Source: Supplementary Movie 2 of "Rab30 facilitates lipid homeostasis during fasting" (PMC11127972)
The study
The authors ask what Rab30, a little-studied Rab GTPase, does in mouse hepatocytes, using knockout mice, protein interaction screens and live imaging of tagged Rab30.

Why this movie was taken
It is part of the description of Rab30 in living cells. Primary mouse hepatocytes express mScarletI-tagged Rab30 from a liver-specific AAV8 vector and are stained with C6-NBD-ceramide, a green-fluorescent live-cell Golgi marker. The paper does not state the display colours; most likely magenta is mScarletI-Rab30 and green is the Golgi stain, but this is unsure. Hoechst 33342 nuclear stain was added, but its channel was not acquired. Single panel, two merged channels, spinning-disk super-resolution confocal (CSU-W1 SoRa), 60x oil objective. 173 frames, played at about 4x speed; the frame interval is not given and no clock is printed. Scale bar 10 µm.

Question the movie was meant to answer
Where are the Rab30-marked structures relative to the Golgi stain, and how, if at all, do the two change in position, shape or contact over time?

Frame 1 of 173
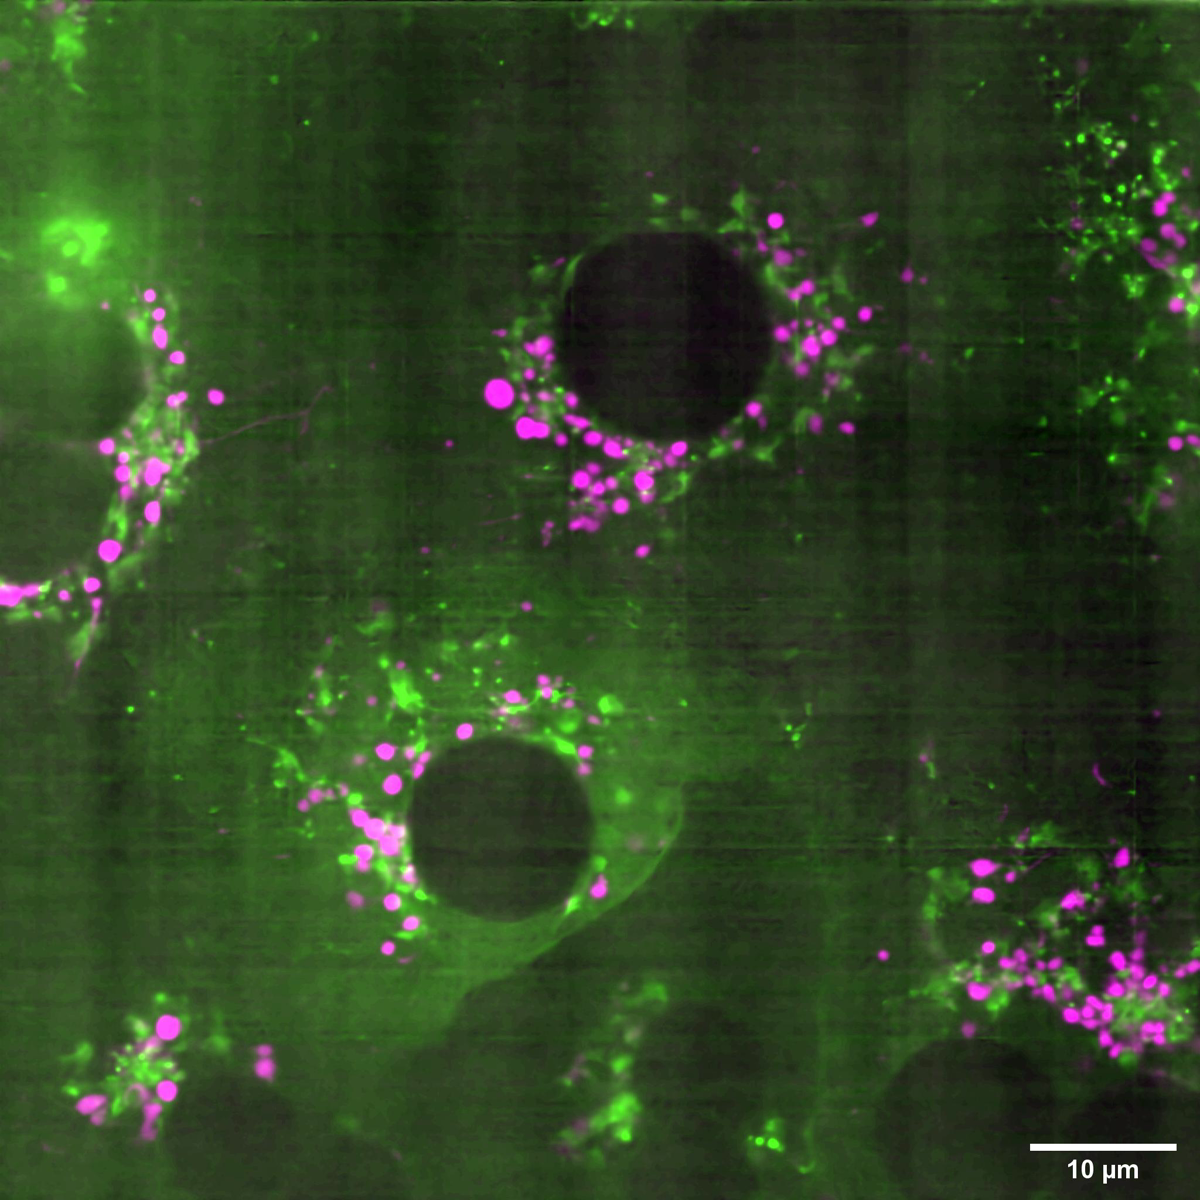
These primary mouse hepatocytes are secretory cells whose Golgi is dispersed around the nucleus as many stacks and tubules, where proteins and lipids are processed and sent on toward the plasma membrane and endosomes. Rab GTPases act as switches here: in the GTP-bound form they sit on a membrane and recruit tethers, motors and other effectors. C6-NBD-ceramide accumulates in the Golgi as cells convert it to fluorescent sphingomyelin and glucosylceramide. The movie tests whether Rab30 stays on those membranes or moves between them and other compartments.

At the start, taking the likely channel assignment, Rab30 is concentrated in the Golgi region, mostly on compact round bodies, from under 1 to about 2 µm wide, which crowd against the nuclei. The paper's Rab30-only movie shows the same bodies and tubules, which supports the assignment. They lie beside and among ceramide-rich ribbons and patches, with only partial overlap, so much of the Rab30 signal appears to mark Golgi-associated carriers or late endosome-like organelles rather than the stacks themselves. Overexpression, or mScarletI persisting in lysosomes, could also produce the largest bodies. The left-hand cell extends two thin Rab30 tubules, probably along microtubules: one, about 7–8 µm long, leaves the Golgi edge and meets a short crosspiece at its outer end; the other trails from a drop-shaped body at the lower end of the same Golgi. Ceramide also faintly labels the cytoplasm, probably ER and other membranes, more strongly in some cells. One frame cannot separate stable contact from chance proximity.

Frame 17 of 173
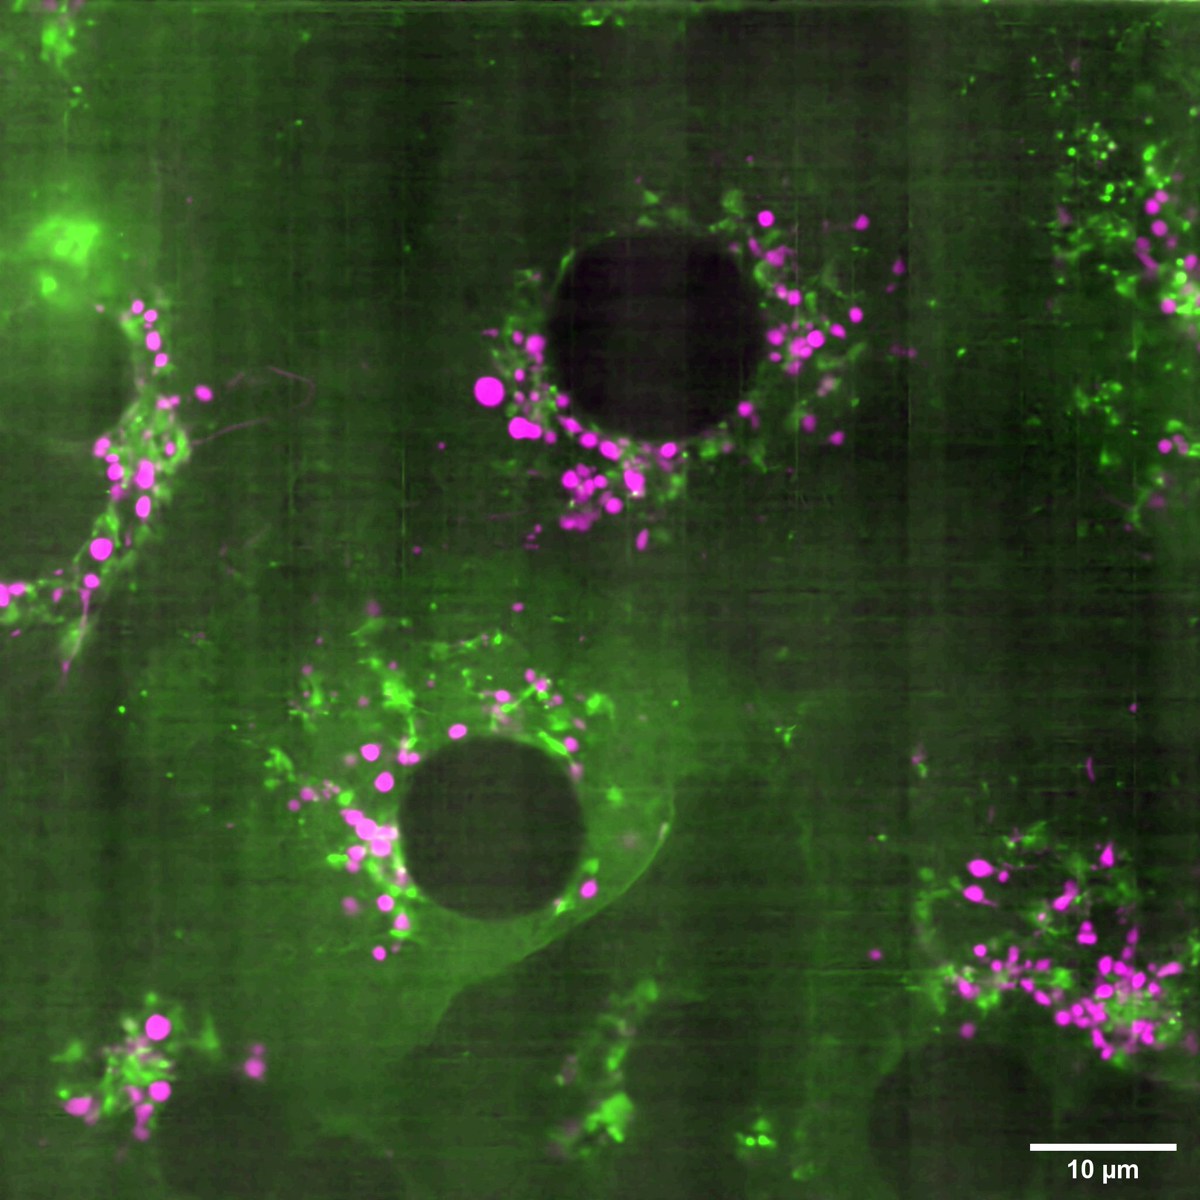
The Rab30 membranes show two behaviours here: round bodies that stay put and thin membranes that divide and travel. In the left-hand cell, the long tubule and the crosspiece at its tip are joined for the first few frames; then a gap opens, the tubule draws back from about 7–8 to about 5 µm, and the freed piece becomes an arched strand several micrometres long. Fission at the junction, perhaps under opposing motor pulls, would explain this best, though two overlapping tubules sliding apart could look similar. Nearby, a small rod-like Rab30 carrier runs about 4 µm outward within roughly eight frames and then turns back, as expected for motor transport along a microtubule. At most a faint ceramide trace follows these membranes, so they may be Golgi-derived or endosomal carriers poor in this lipid, or too thin to detect.

Most large bodies keep their neighbours, size and place beside the nuclei and ceramide ribbons once the field's common drift is discounted. That persistence favours tethering or crowding over chance passing, but does not prove membrane contact. At the Golgi edge where the tubule starts, a ceramide ribbon comes to curve around a dim Rab30 body. I see no clear fusion or transfer between the two markers.

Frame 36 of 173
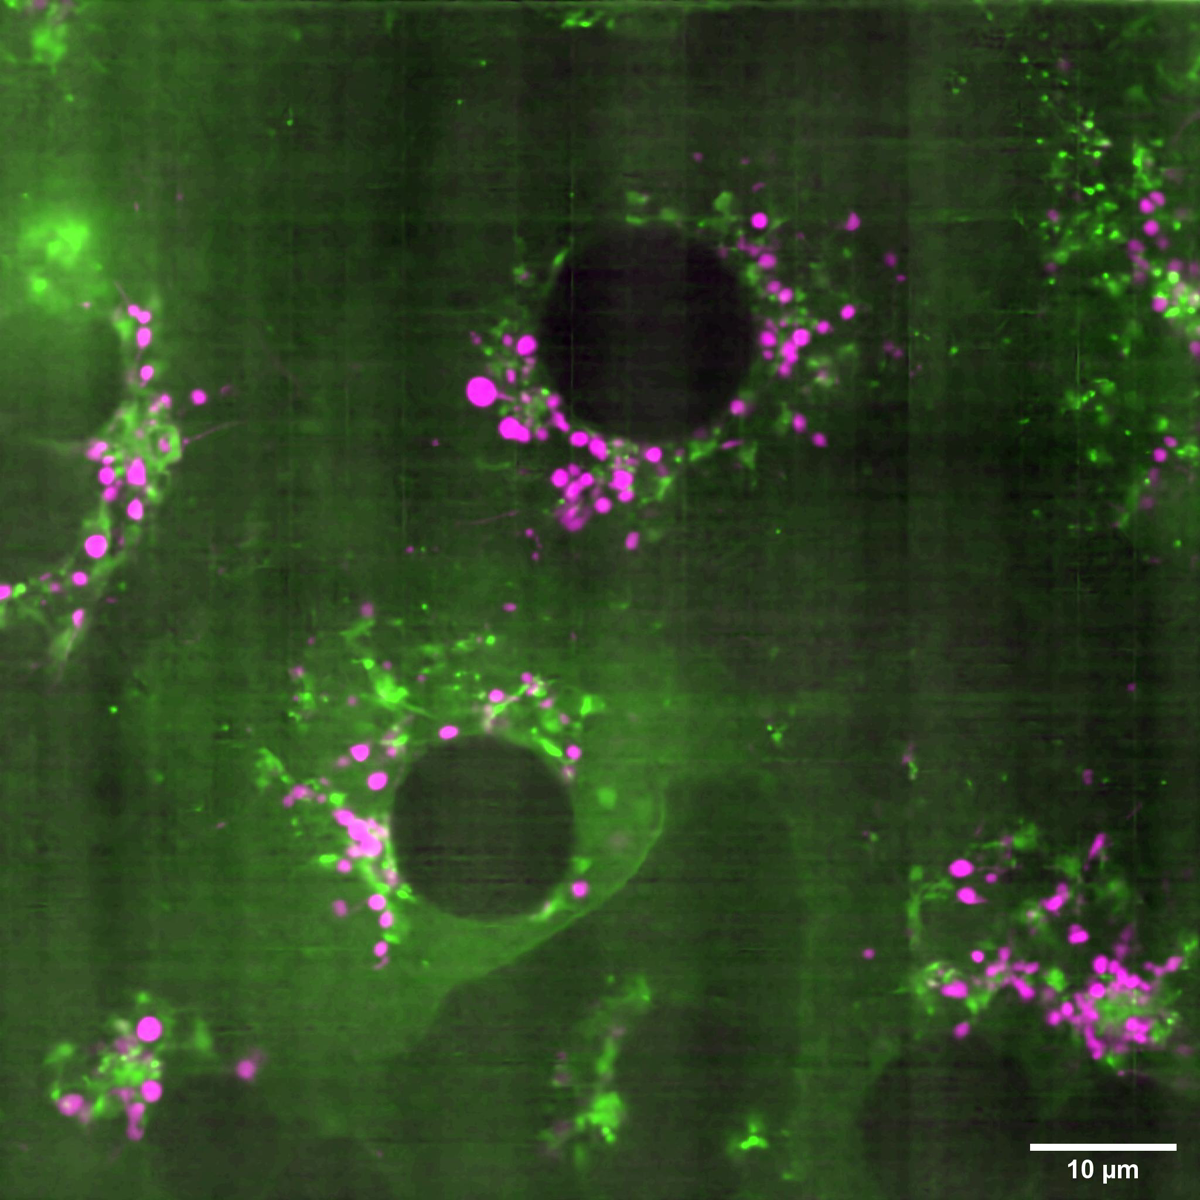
The Rab30 tubules keep changing within this interval while the round bodies barely move, so the two pools differ in dynamics as well as shape. The freed strand beyond the Golgi of the left-hand cell dims to a faint, bent line but is still there at the end; it has probably drifted partly out of focus or lost Rab30 rather than broken up. The straighter tubule nearer the Golgi shortens to about 4 µm and stays anchored at the Golgi edge, which fits a tubule held along a microtubule while its outer end retracts.

The ceramide membranes also remodel. In the cell with the bright cytoplasm, the strand that linked the largest outer Golgi patch to a patch at the nuclear edge breaks into separate spots, while a second fine process from the large patch comes and goes and ends well formed. Nearby Rab30 bodies hold their places, so this local Golgi reshaping does not visibly drag them along. In the left-hand cell, ceramide-rich membrane still curves around the dim Rab30 body, possibly a Golgi ribbon wrapping it, though overlap in depth could look the same. I see no clear fusion or transfer.

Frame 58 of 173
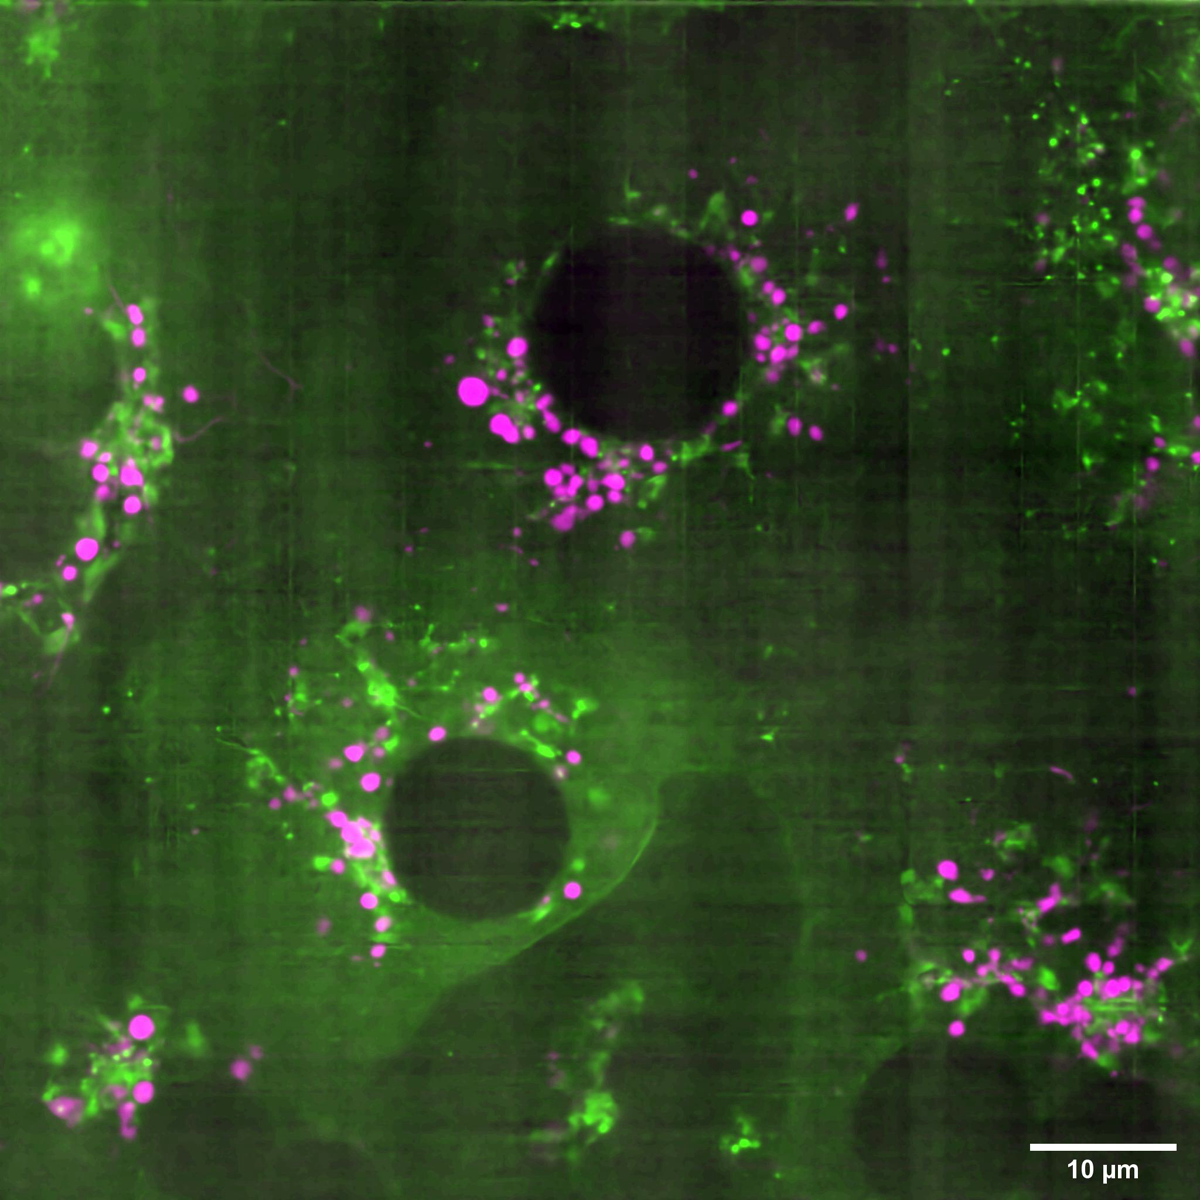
The Golgi-derived ceramide membranes and the Rab30 tubules keep remodelling on separate paths, while the large Rab30 bodies hold their perinuclear places. In the left-hand cell, the long-lived Rab30 tubule stays attached at the Golgi edge but goes from nearly straight to kinked and wavy. It may have lost tension, or be following a microtubule that buckles or is pushed by motors. The strand freed earlier brightens again farther out as a smooth curve with no visible link to the Golgi, so it is a long-lived detached carrier that dims when it leaves focus. Within the Golgi, a wedge-shaped Rab30 body begins to send a thin tail past its neighbour, so round bodies can also be drawn into thin membrane.

In the cell with bright cytoplasm, an outlying Golgi patch keeps the thin ceramide process that points away from the nucleus, and the largest patch keeps a fluctuating one toward it. Both lack obvious Rab30.

The ceramide ribbon still curves around the dim Rab30 body, which lies against its inner face, so this arrangement is lasting rather than a passing overlap. Neighbouring bodies stay close to ceramide membrane without clear fusion or transfer.

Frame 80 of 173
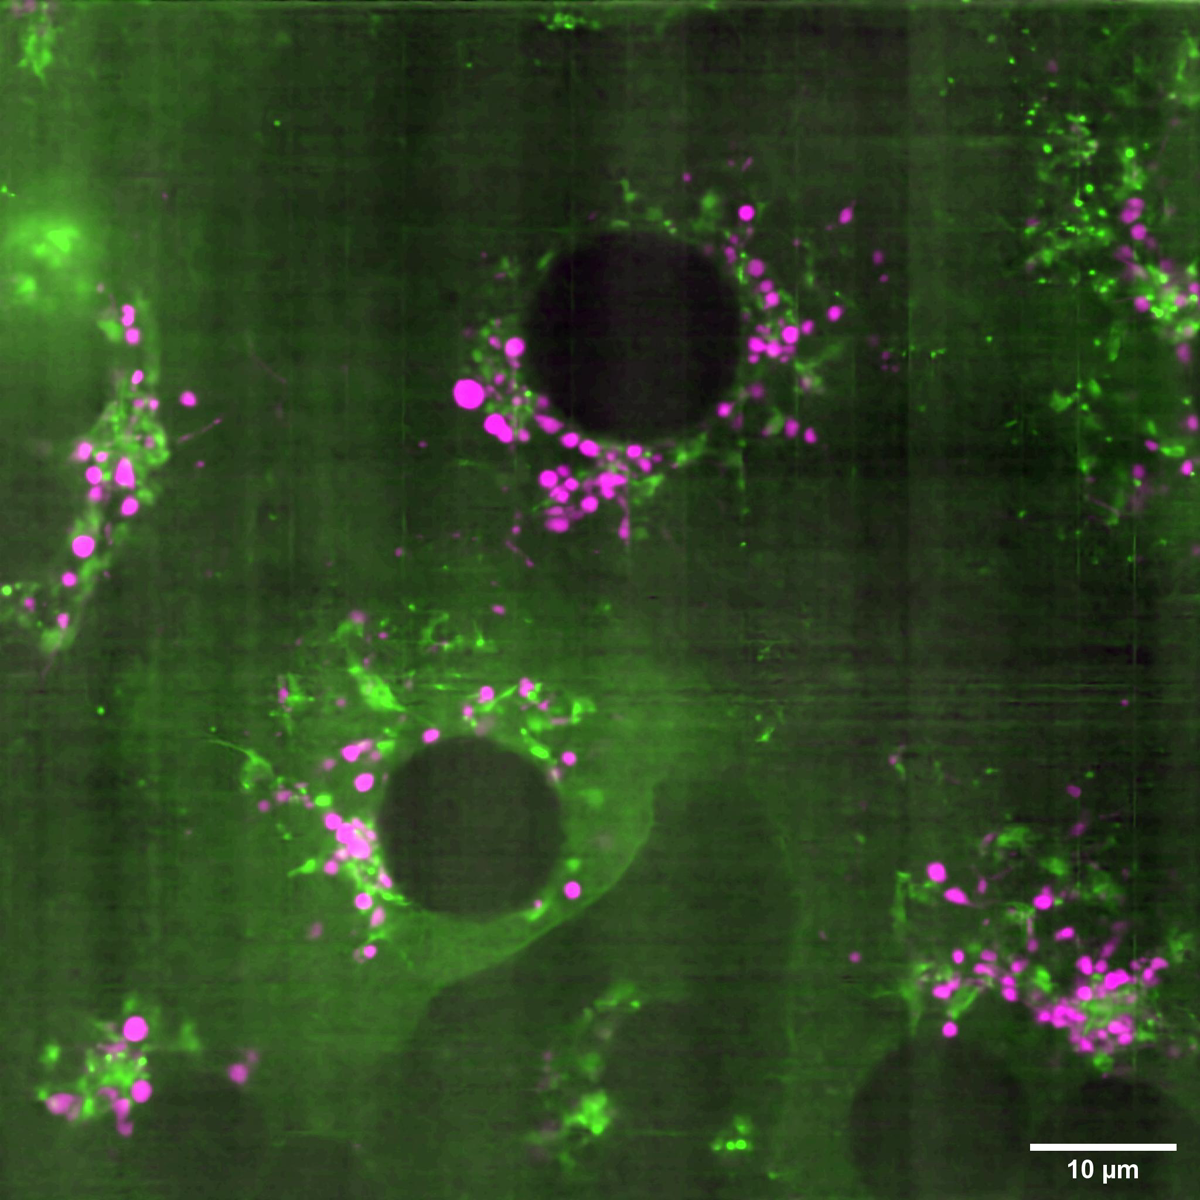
The Rab30 membranes keep exchanging thin forms while most large bodies hold station beside the nuclei. In the left-hand cell, the long-lived tubule folds back on itself at its base, then parts from the Golgi edge and ends as a shorter, straighter free piece with a small bright spot near its outer end. Fission at its Golgi end would release it, though the link may have tilted out of focus. A small round Rab30 carrier appears just outside the same Golgi edge midway through and stays there. The curved strand farther out remains, faint, with a brighter tip. The tail of the wedge-shaped body lengthens briefly and is then taken back in.

In the central cell, a body beyond the perinuclear cluster stretches toward it late in the interval and ends joined to it by a thin Rab30 strand, and a fine, beaded strand reappears farther out. Bodies are therefore neither all immobile nor rigid.

The ceramide-rich Golgi of the cell with bright cytoplasm remodels again. Its largest patch loses its thin process toward the nucleus and then sends out another, still present at the end, while the outlying patch keeps its outward process and a perinuclear patch becomes drawn to a point. These processes lack obvious Rab30, which weakens the idea that Rab30-coated membrane forms them. I see no clear fusion or transfer between the markers.

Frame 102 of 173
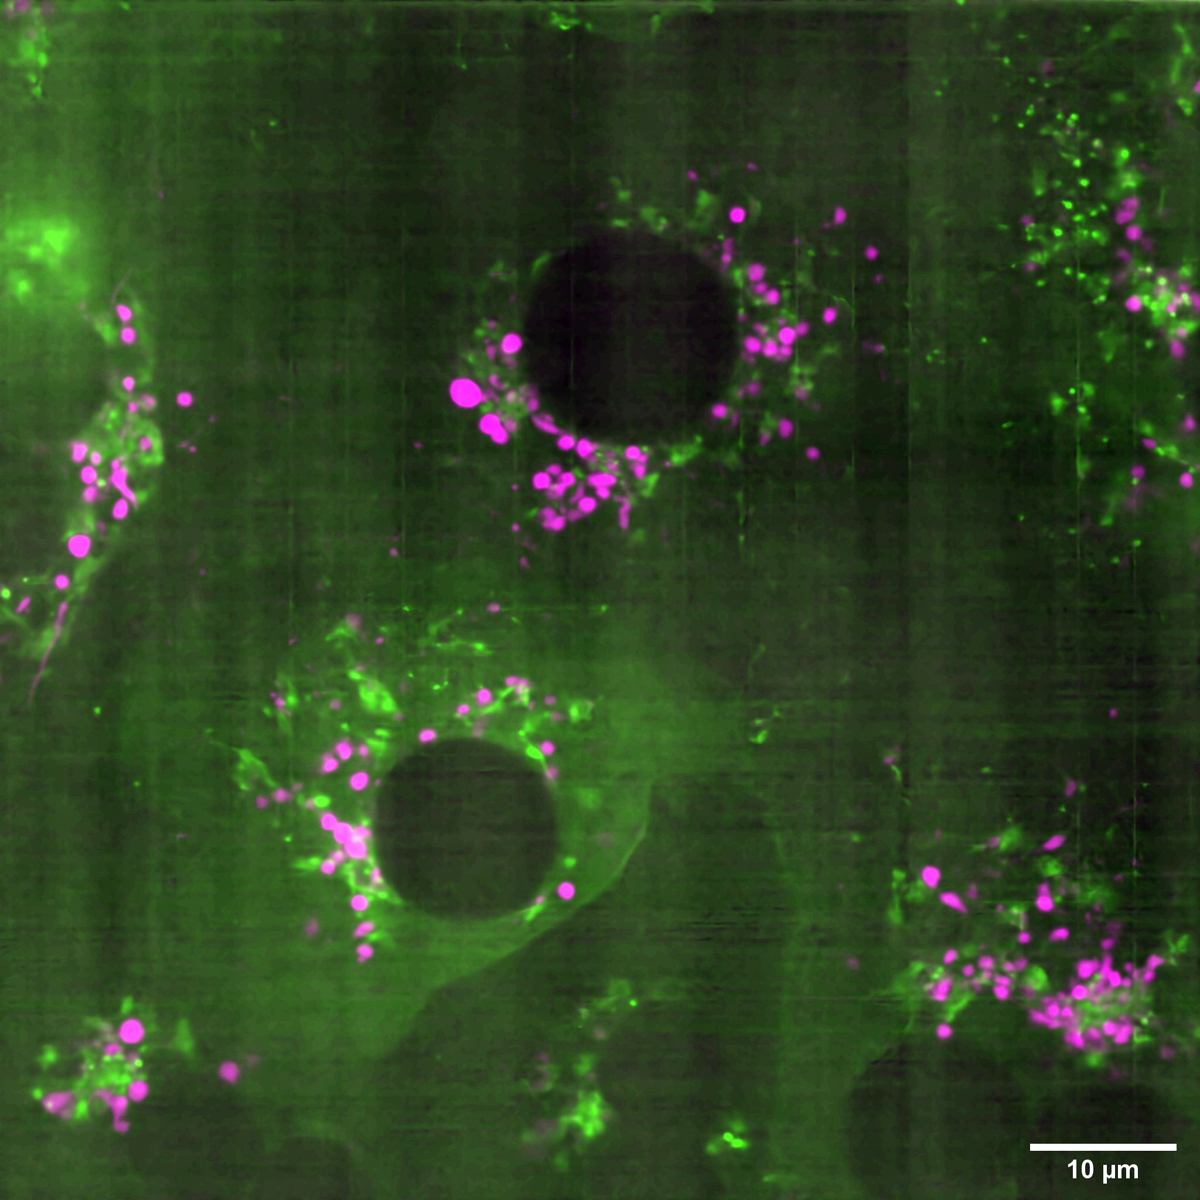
The Rab30 membranes now link their two shapes: in the left-hand cell, round bodies are drawn out into tubules. The wedge-shaped body within its Golgi lengthens into a tapered, tail-like form midway through and keeps it. At the lower end of the same Golgi, a drop-shaped body that has carried a faint thin tail is abruptly converted, within a frame or two near the end, into a thin process about 7 µm long. Motors pulling along a microtubule, or relief of a constriction that lets membrane flow into the existing tail, could explain such speed. The conversion weakens my earlier split into two distinct pools; they may be interchangeable states of one compartment. In the central cell, the largest body also becomes slightly teardrop-shaped.

The long-lived tubule looks broken into a bright inner piece and an outer spot for a while, but a faint thread joins them again by the end, so it has not clearly divided. The small round carrier that appeared beside it moves up to its inner end and stops there, close but still distinguishable. The curved strand farther out is lost.

In the cell with bright cytoplasm, the largest patch loses its process toward the nucleus and the pointed perinuclear patch shortens, while the outlying patch's outward process wavers but remains. Most large Rab30 bodies still hold their positions beside Golgi membrane, without clear fusion or transfer between the markers.

